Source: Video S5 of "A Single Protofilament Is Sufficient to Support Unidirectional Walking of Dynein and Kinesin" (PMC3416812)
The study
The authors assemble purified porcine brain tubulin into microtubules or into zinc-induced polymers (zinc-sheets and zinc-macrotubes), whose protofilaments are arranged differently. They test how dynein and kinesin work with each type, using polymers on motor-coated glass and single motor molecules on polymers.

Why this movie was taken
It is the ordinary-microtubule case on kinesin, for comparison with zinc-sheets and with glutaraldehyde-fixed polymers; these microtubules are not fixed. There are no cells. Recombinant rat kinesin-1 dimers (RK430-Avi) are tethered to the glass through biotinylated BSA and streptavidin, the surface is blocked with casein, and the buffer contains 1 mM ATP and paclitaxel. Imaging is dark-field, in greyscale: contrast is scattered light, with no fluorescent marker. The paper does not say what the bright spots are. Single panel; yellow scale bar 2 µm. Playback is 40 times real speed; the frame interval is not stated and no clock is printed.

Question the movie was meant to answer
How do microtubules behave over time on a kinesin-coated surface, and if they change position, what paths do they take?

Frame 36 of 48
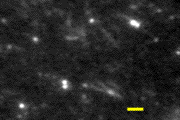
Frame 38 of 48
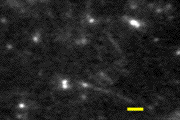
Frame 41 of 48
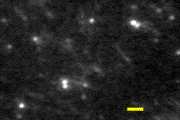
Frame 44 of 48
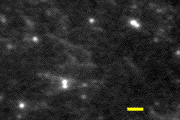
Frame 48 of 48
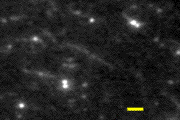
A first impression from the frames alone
A short opposite-heading microtubule appears to turn sharply instead of holding its heading. Seen: in frames 38-42 a short filament lies steeply and shifts back along that steep axis. From frame 43 the filament on its continuing track lies almost horizontal, is bright in frames 45-46, and moves along this new axis at ordinary gliding pace. The change is roughly 40-50 degrees within one or two frames. In frame 48 it looks like two short parallel pieces. My notes called it one microtubule keeping its heading, which the orientation does not support. Established: a filament held by several motors is confined sideways, while one held by a single motor can swivel. Inference: a very short microtubule may pivot on one kinesin before its tip is caught by another. Alternatively, a second filament took over the track at frames 42-43, when a hazy oblique filament also lay there.

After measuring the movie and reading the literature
A short microtubule probably turns sharply while gliding
One short microtubule gliding on kinesin seems to turn by about 45 degrees within about three seconds and then glide on, but the turn itself is too faint to follow, so a swap between two microtubules cannot be excluded and the cause is untested.

Microtubules pushed by surface kinesin normally hold their heading, because several motors confine the body sideways. The first reader saw one short filament that seemed to break this rule. Two tests that the claim needs did not succeed: the filament cannot be followed with certainty through frames 43-44, and the motor that might act as pivot is invisible in dark-field.

What is seen: from frame 38 to 42 a filament of up to about 2 µm lies 30-41 deg from horizontal and moves up and left along that axis; from 45 to 47 a filament of similar size lies 5-19 deg the other side of horizontal and moves left. Heading from displacement alone goes from 44 to -1 deg, at 4.0 and 4.45 px per frame. At the published 540 nm/s a frame is about one second. The fitted paths meet within 3 px at frame 43, with no clear horizontal filament on the incoming track.

What speaks against it: frame 44 gives different angles in different fits, so 'one or two frames' becomes 'between frames 42 and 45'. The stated refutation, steep and horizontal objects together in 42-44, is literally met, but the steep body near (72,59) is already there in frame 42 beside the tracked filament, so it is a third one. A leftover steep filament at the predicted place fits no better than many randomly placed segments: not found, not excluded. Later a long filament covers that path.

The count is one candidate in five short filaments fitted in this movie. Two others hold heading, one bends gradually by about 21 deg, one is unreadable. A similar apparent turn in frames 34-37 looks like two filaments meeting. None of three other movies shows a clear repeat: smooth turning in S6, none by eye in S1, circling sheets in S7. None is the same condition.

I put one turning microtubule at 65%, two filaments at 30%. A swivel on one kinesin followed by tip capture is the simplest cause, but inferred; a glancing collision remains possible.

The paper calls paths mostly straight and measures curvature over 5 µm with marks every 3 s. Figure 2A includes one kinesin trajectory with an abrupt jog, uncommented; Figure S3E shows a low mean curvature. Pivot points and tip capture are described in passages of PMC6510761, and rotation as the mark of one-motor transport in PMC3424228. This is at most one imperfectly resolved instance of known behaviour.

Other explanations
1. TWO FILAMENTS (about 30%): the steep one fades or passes under long filament C, and a second lands and glides left. FOR: frames 43 and 44 show a steep body B at (72,59) beside the horizontal one; a similar meeting occurs at frames 34-37; crowding is heavy. AGAINST: B is already in frame 42 at about (71,57), over 20 px from the tracked filament at (93,65), so it is not its continuation; the second would have to land at the right spot, time and speed. TEST: a leftover steep segment at the predicted place lowers the residual by 6.0% in frame 43 and 10.4% in 44, but 40% and 20% of randomly placed segments do as well or better. So there is no positive evidence for it, and no exclusion. Later frames cannot test it because C covers the path.
2. COLLISION with B or C deflecting the tip (about 15%, within the one-filament case). FOR: B and H touch in an L shape in frame 43. AGAINST: the new axis follows neither B (54 deg) nor C (28 deg).
3. PIN OR DEAD MOTOR causing a slow-down and swing (about 5%, within the one-filament case): the apparent centre hardly moves over 43-44, but those fits are poor.
4. CAMERA OR VIDEO ARTEFACT (under 5%): no frame blending found.

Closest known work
PMC6510761 (passages opened), the nearest: kinesin spacing on gliding microtubules; reviews the theory of a free tip exploring until a motor catches it, with rotational diffusion at low density, and cites van den Heuvel et al. for pivot points in gliding trajectories. Same: pivot-and-catch steering. Differs: no single sharp turn of a short filament in the passages read.
PMC3424228 (passages opened): simulation; cites Leduc et al., who used filament rotation to tell transport by one, two or more kinesins. Same: a filament on one motor rotates. Differs: the subject is stepping.
PMC8866476 (passages opened): tip fluctuations set the path; motor spacing 0.35-0.67 µm.
PMC4569553 (search hit only, not opened): rotation about the long axis.
Established knowledge, not opened: Howard, Hudspeth and Vale 1989, swivelling about a single kinesin.
Left as new: nothing in kind; only one imperfectly resolved example.

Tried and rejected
One-frame pivot from single-segment fits: failed, frame 44 is ambiguous. Multi-segment comparison for 43-44 and its random-placement null: no evidence for a leftover steep filament, no exclusion. Matched filter for the steep filament carrying straight on: weak at 43-45, then swamped by filament C. Filament B as the old filament keeping its heading: rejected, both are present in frame 42. Frame blending: not supported. Second sharp turn at frames 34-37: looks like separate filaments. Sharp turn in S6: not found (axis angles after frame 44 unreliable there, filament nearly round). A second candidate among four comparison filaments: none clear, one unreadable.

